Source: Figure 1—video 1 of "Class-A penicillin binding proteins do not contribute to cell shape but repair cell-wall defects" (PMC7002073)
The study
The authors use CRISPR interference to tune the levels of two class-A penicillin-binding proteins, PBP1a and PBP1b, in the rod-shaped bacterium Escherichia coli. These enzymes build the peptidoglycan cell wall. The authors test what they do for cell shape and for the integrity of the cell envelope.

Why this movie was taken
It follows a cell of strain AV44, in which PBP1a is fused to RFP and PBP1b to GFP at their native loci. The cells carry plasmid pAV20 with guides G20-R20, the strongest used, which repress both fusions through inducible dCas9. Filming starts about 5 h after CRISPR induction. It is a single-panel greyscale time-lapse that appears to be phase contrast, with cells dark on a grey background; no fluorescence is shown. The printed clock counts from the start of the movie, from 0 to 35 min. Scale bar 5 µm. The growth medium for this movie is not stated with certainty.

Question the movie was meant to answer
What happens, if anything, to the dimensions, outline and appearance of a cell over time while both enzymes are strongly repressed?

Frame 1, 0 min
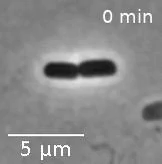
The *E. coli* cell resists its own turgor with a thin peptidoglycan sacculus lying between inner and outer membranes. Known from other work: the Rod complex (MreB, RodA, PBP2) lays down oriented glycan strands that set rod shape, FtsZ-guided enzymes including PBP3 build the septum, and hydrolases open the mesh so new strands can go in. PBP1a and PBP1b both polymerise and crosslink glycan, are not stably bound to MreB (PMC5078992), and probably fill or repair gaps; losing both is lethal (PMC9111525). Here dCas9 has been blocking transcription of both for about 5 h, so existing enzyme should have been diluted by growth. The film tests whether the wall can still hold shape and pressure.

At this moment the envelope is holding. The cell is late in division, with two rod-shaped halves of about 2.3 and 2.5 µm, roughly 1 µm wide, joined at a deep, sharp midcell constriction, so septal synthesis has got this far; whether the daughters have already separated can't be resolved. Both halves are uniformly phase-dark with smooth sides and rounded poles, meaning dense cytoplasm is retained, with no bulge or leak visible. A neighbour at the field edge is paler, possibly because it has lost contents, though focus could also explain it.

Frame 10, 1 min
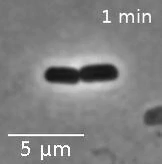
The envelope still holds in both halves while the wall appears to be expanding already. The two outer poles move apart by almost 0.1 µm, from about 4.8 to just under 4.9 µm, and the gain is the same wherever the cell's edge is drawn. That is about 2% in one minute, what a cell doubling every 30 to 50 min would add, but it is only a little more than the finest step these edges allow, so the rate is not yet secure. The main cell and its paler neighbour also shifted together, which is stage drift, not motility or a response.

Both halves stay evenly phase-dark with smooth sides, so their cytoplasm is retained, and the midcell cleft is no deeper or wider. Expansion without a visible defect fits a wall that can carry turgor for a while with little PBP1a and PBP1b, probably because the sacculus already built bears the load and any defects have not reached a critical size. The neighbour is no paler than before, so it is not visibly losing more contents now.

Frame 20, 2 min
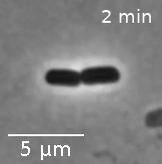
Both halves still hold their turgor and contents: they remain evenly phase-dark, straight-sided and about 1 µm wide, with no bulge, and the midcell cleft is unchanged. The wall keeps expanding. The outer poles sit about 0.06 µm further apart than a minute ago, at a little over 4.9 µm, so the trend of the first minute has continued and totals about 3%. Stage drift shared with the neighbour can't produce this, because it moves both poles together.

Elongation without visible widening suggests that the Rod complex, which the guides do not target, is still inserting oriented strands along the sidewalls while PBP1a and PBP1b are scarce. That would probably matter for integrity, because hydrolases must keep opening the mesh as the wall expands, and any gaps left unfilled could accumulate. The neighbour stays equally pale.

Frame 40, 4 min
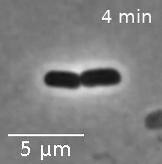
The wall goes on expanding at a nearly steady pace, so growth continues despite scarce PBP1a and PBP1b. The cell pair has lengthened to about 5.05 µm from just over 4.9 µm, and its outer poles moved apart in opposite directions, which shared stage drift cannot explain. That is roughly 6% since the start, or a doubling time near 50 min if it continues, though edge blur leaves this rate uncertain. Both halves share the gain; the longer has grown to about 2.6 µm and the shorter to just over 2.3 µm.

Width stays near 1 µm and the sides remain smooth, so the new surface is going into length. The Rod complex probably still guides this insertion, although residual PBP1a and PBP1b could contribute. Both halves remain evenly phase-dark, with no bulge or loss of contents, and the cleft has not visibly deepened. Any defects accompanying this expansion are still too small to see.

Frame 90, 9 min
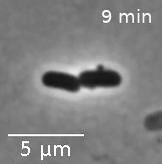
The sacculus of the longer half has probably failed locally, and turgor is now pushing a bleb out through its sidewall. A faint bump appears at about 5 to 6 min midway along that half, away from septum and pole, then enlarges steadily to a rounded knob about 0.4 µm across by 9 min. Because the knob is dark, it probably contains cytoplasm, meaning inner membrane has herniated through a gap in the mesh; an outer-membrane bleb filled with periplasm should look paler, but at this size blur prevents certainty. A likely cause is a hydrolase-opened gap left unrepaired with PBP1a and PBP1b scarce. Both bodies stay dark and rod-shaped, so this is not yet lysis.

Elongation slows as the bump emerges, from about 0.07 to 0.02 or 0.03 µm per min, reaching about 5.2 µm without general widening. The halves have also tilted and become offset at their junction, probably because the septal connection is loosening or already cut. The new pole of the shorter half bows out by about 0.07 µm on one flank, either normal rounding of a fresh pole or a weak spot. A slight swelling of under 0.1 µm on the longer half's opposite flank, nearer the septum, remains ambiguous.

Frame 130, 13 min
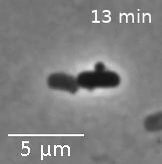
The shorter daughter has lysed, losing its turgor quickly and its contents slowly. It is fully phase-dark at 11 min and has shortened from about 2.5 to 2.2 µm by 12 min, as expected when turgor collapses and the stretched sacculus relaxes. Its phase density goes more gradually, with about a tenth of its contrast lost by 12 min and a fifth by 13 min, so dense cytoplasm is probably leaking through a small breach. It keeps a rod-like ghost, so much of its wall remains. It had no discrete bleb, but its new pole had bowed out on one flank by about 0.1 µm before lysis. A small irregular lump now sits there, so this newly made wall is the likeliest breach, though the breach itself is not resolved.

The longer daughter stays dark, which shows that the two cytoplasms were already separated by a closed septum. Its bleb widens from about 0.4 to 0.6 µm and stays dark, supporting turgor-driven herniation of cytoplasm; the opposite-flank bump persists at just over 0.1 µm, probably a second weak spot. The lysed daughter is coming to resemble the pale neighbour, strengthening the idea that the neighbour had lysed earlier.

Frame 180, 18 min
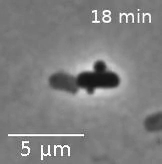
The surviving daughter's wall has now probably failed at a second site. The ambiguous bump on the flank opposite the first bleb pushes out from about 14 min into a distinct dark knob, roughly 0.5 µm across. The first bleb also enlarges, to about 0.75 µm, and rounds up on a slightly narrower neck, as expected if turgor drives membrane-bound cytoplasm through a small gap while the surrounding sacculus stays stiff. Separate failures suggest scattered unrepaired defects in the mesh rather than general softening, since the rod keeps its 1 µm width.

The rod itself has stayed near 2.7 µm since about 9 min, although its pace over the first 5 min would have added another 0.2 µm in this interval alone. Wall elongation has nearly or fully stopped, with volume going into the blebs instead. The body remains dark, so its membrane is still sealed.

The lysed daughter fades until about 15 min and only slightly after that, probably as the last material able to escape leaks out. The bright phase halo of its sister lies over its septal end, which may exaggerate the late paling and makes that end look tapered.

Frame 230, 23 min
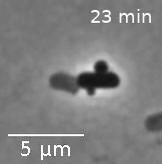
The surviving daughter keeps moving volume into its blebs while its sacculus no longer measurably expands. The first bleb swells gradually from about 0.75 to 0.85 µm and stays round on its narrower neck, and the second protrudes a further 0.1 µm. The rod holds at about 2.7 by 1 µm, a further 5 min without elongation, which strengthens the idea that its wall growth has stalled.

If the first bleb is roughly spherical, it has gained about 0.1 µm³, some 5% of the rod's volume, with no sudden jump. That is about 0.02 µm³ per min, not far below the 0.03 µm³ per min that elongation added to this daughter during the first 5 min, so volume growth has probably been redirected more than switched off. Bilayers tolerate only a few percent stretch, so this bleb's roughly 25% larger surface probably needs newly made lipid or membrane drawn from the rod. Continued synthesis of cytoplasm could explain why rod and bleb stay dark; a dilution of 5% would be hard to see. The membrane therefore still seals two visible wall failures.

The lysed daughter pales only marginally and keeps its shape, probably nearly drained within its remaining wall.

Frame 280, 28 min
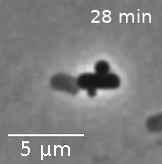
The surviving daughter is still inflating its first bleb, but more slowly. The bleb grows from about 0.85 to 0.9 µm, now nearly as wide as the rod. If spherical, it has gained roughly 0.06 µm³, about half of the previous 5 min, so expansion is slowing rather than running away, and falling turgor or a limited supply of membrane could explain it. The second bleb extends only slightly.

The rod stays near 2.7 µm long. It does not shorten as its sister did on lysing, so it probably keeps much of its turgor while its elongation remains stalled. Rod and bleb are still dark, meaning the membrane is sealed.

That survival is notable, because membrane tension rises with radius for a given pressure. At about 1 atm of turgor a bleb this wide would carry roughly 20 mN/m, at or above the 10 to 20 mN/m that ruptures a bilayer, and bulges on β-lactam-treated *E. coli* last about 3 min on average but tens of minutes when turgor is lowered (PMC8372035). This one has lasted over 20 min. The outer membrane, known to bear load in *E. coli* (PMC10469335), or some peptidoglycan within the bleb may be helping, or turgor has partly fallen.

The lysed daughter is essentially unchanged, its remaining wall still keeping its shape.

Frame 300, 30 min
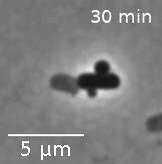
The surviving daughter is still sealed and shows no clear structural change over these two minutes. Its rod remains about 2.7 by 1 µm, and rod and blebs stay equally dark, so there is no sign that cytoplasm is escaping as it did from its sister. The first bleb is still about 0.9 µm across on its narrower neck. At its earlier pace it would have widened by only about 0.02 µm, within the edge blur, so slow inflation may be continuing, but a pause can't be excluded. The second bleb's slight extension is equally marginal.

This daughter has now kept its contents for about 24 min since its first bleb appeared, whereas its sister lysed without a discrete one. A wall gap is therefore not immediately lethal here; survival probably depends on whether the membrane over the gap can gain area and withstand the remaining pressure. The lysed daughter's ghost keeps its shape and paleness.

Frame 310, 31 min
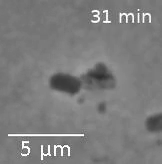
The surviving daughter has lysed explosively. It was dark and sealed at 30 min, but one minute later its rod is a ragged, faint ghost, shortened from about 2.7 to 2.3 µm as turgor collapses. The first bleb has paled and shrunk but remains attached, with dense residue at its base, perhaps condensed nucleoid or collapsed membrane. The second bleb is gone, and two small dark pieces lie beyond that flank, probably membrane vesicles or cytoplasmic debris thrown out by the burst. This makes the second, smaller bleb the likelier rupture site, though the moment itself was missed and the wider first bleb should carry the higher membrane tension.

With no visible runaway swelling beforehand, the membrane probably reached its rupture tension or the wall gap tore open. This daughter lost most of its density within a minute, while its sister faded over several minutes and kept about two thirds of its contrast, which suggests a wider breach here. Under osmotic downshock, *E. coli* likewise divide into bursters and slower leakers (PMC3869158).

Freed from this cell's phase halo, the sister shows as a blunt rod about 2.0 by 1.1 µm, with a small lump still at the flank of its septal end.

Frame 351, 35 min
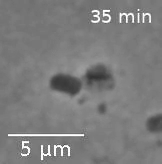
The burst daughter is now settling passively, with no sign of recovery. Most of the change comes within about a minute of the last frame: residue at its septal end retracts or disperses, shortening the visible ghost from about 2.3 to 1.9 µm, while the narrow bleb remnant becomes a broader, paler dome over a persistent dense band. Unpressurised membrane probably slumped or partly resealed and swelled there; the band could be condensed nucleoid, aggregated protein or folded membrane. From 33 min the remains barely change. The ejected pieces stay nearby, so they are probably vesicles or aggregates rather than soluble cytoplasm.

The sister stays about 2.0 µm long without growing, so its sacculus still holds a rod shape and apparently much dense material.

Both daughters failed within 31 min, by different routes. With PBP1a and PBP1b strongly repressed, this cell kept its rod width while elongating, but lost local wall integrity, fitting a repair role; one cell cannot prove that mechanism.

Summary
*E. coli* holds its turgor with a thin peptidoglycan sacculus that must be opened and refilled as it grows; PBP1a and PBP1b are thought to help fill gaps. At the start, about 5 h into repression, two joined daughters were phase-dark and smooth. They lengthened from about 4.8 to 5.15 µm in 5 min without general widening, probably under Rod-complex guidance, then slowed to about a third of that rate. From about 5 to 6 min, a dark bleb pushed through the middle of the longer daughter's sidewall. Between 11 and 12 min the shorter daughter lysed without a discrete bleb, after its new pole had bowed slightly on one flank; it shortened at once but faded over several minutes. Its sister stayed dark, showing that their cytoplasms were already separate. From about 14 min, a second bleb grew clearly from the survivor's opposite flank. By 28 min the first bleb was about 0.9 µm wide, its growth slowing, while the rod stayed near 2.7 by 1 µm. Between 30 and 31 min this daughter burst, leaving a shortened ghost and ejected fragments, with no recovery by 35 min.

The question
The movie answers this clearly for the one dividing cell and only partly in general. The cell elongated slightly at nearly constant width (0 and 4 min), then its outline failed locally as blebs while the rod between them kept its shape (18 and 28 min). Both daughters finally lost phase density and shortened, the first from 11–12 min (still pale at 18 min), the second by 31 min (remains at 35 min). Envelope integrity therefore failed before rod width did. The movie shows neither the fluorescence confirming repression nor an unrepressed control, and cannot reveal width changes during the preceding 5 h, so causation must come from other experiments.

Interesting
1. The survivor's rod stopped measurably lengthening at about 9 min, as its blebs grew. The blebs then gained roughly the volume that elongation had been adding, until about 23 min, and about half as much afterwards. Growth may have been diverted into the blebs, or falling turgor may have slowed wall expansion. The stall is fairly certain, its cause is not. Fluorescent D-amino acid pulses, MreB tracking and a membrane dye would separate these.

2. The first bleb lasted about 24 min and reached about 0.9 µm on a narrower neck, whereas bulges on β-lactam-treated cells last about 3 min on average unless turgor is lowered (PMC8372035). Outer membrane or some peptidoglycan may support it, or turgor may have dropped. Its persistence is clear, its structure a guess. Two-colour membrane labels, a cytoplasmic marker, cryo-electron tomography and osmotic shocks would test this.

3. The sisters lysed differently: one leaked over minutes and kept a fairly dense, rod-like ghost, the other burst within a minute into ragged remains. Wild-type cells killed by D-cycloserine in another movie of this study also show both gradual and one-step fading, so the two routes are not special to this repression. Breach size or place, perhaps a new pole versus a sidewall, may decide between them. The difference is clear, but two daughters are too few to generalise. Faster imaging of many divisions, with septal-wall labelling and a leakage dye, could map rupture sites.

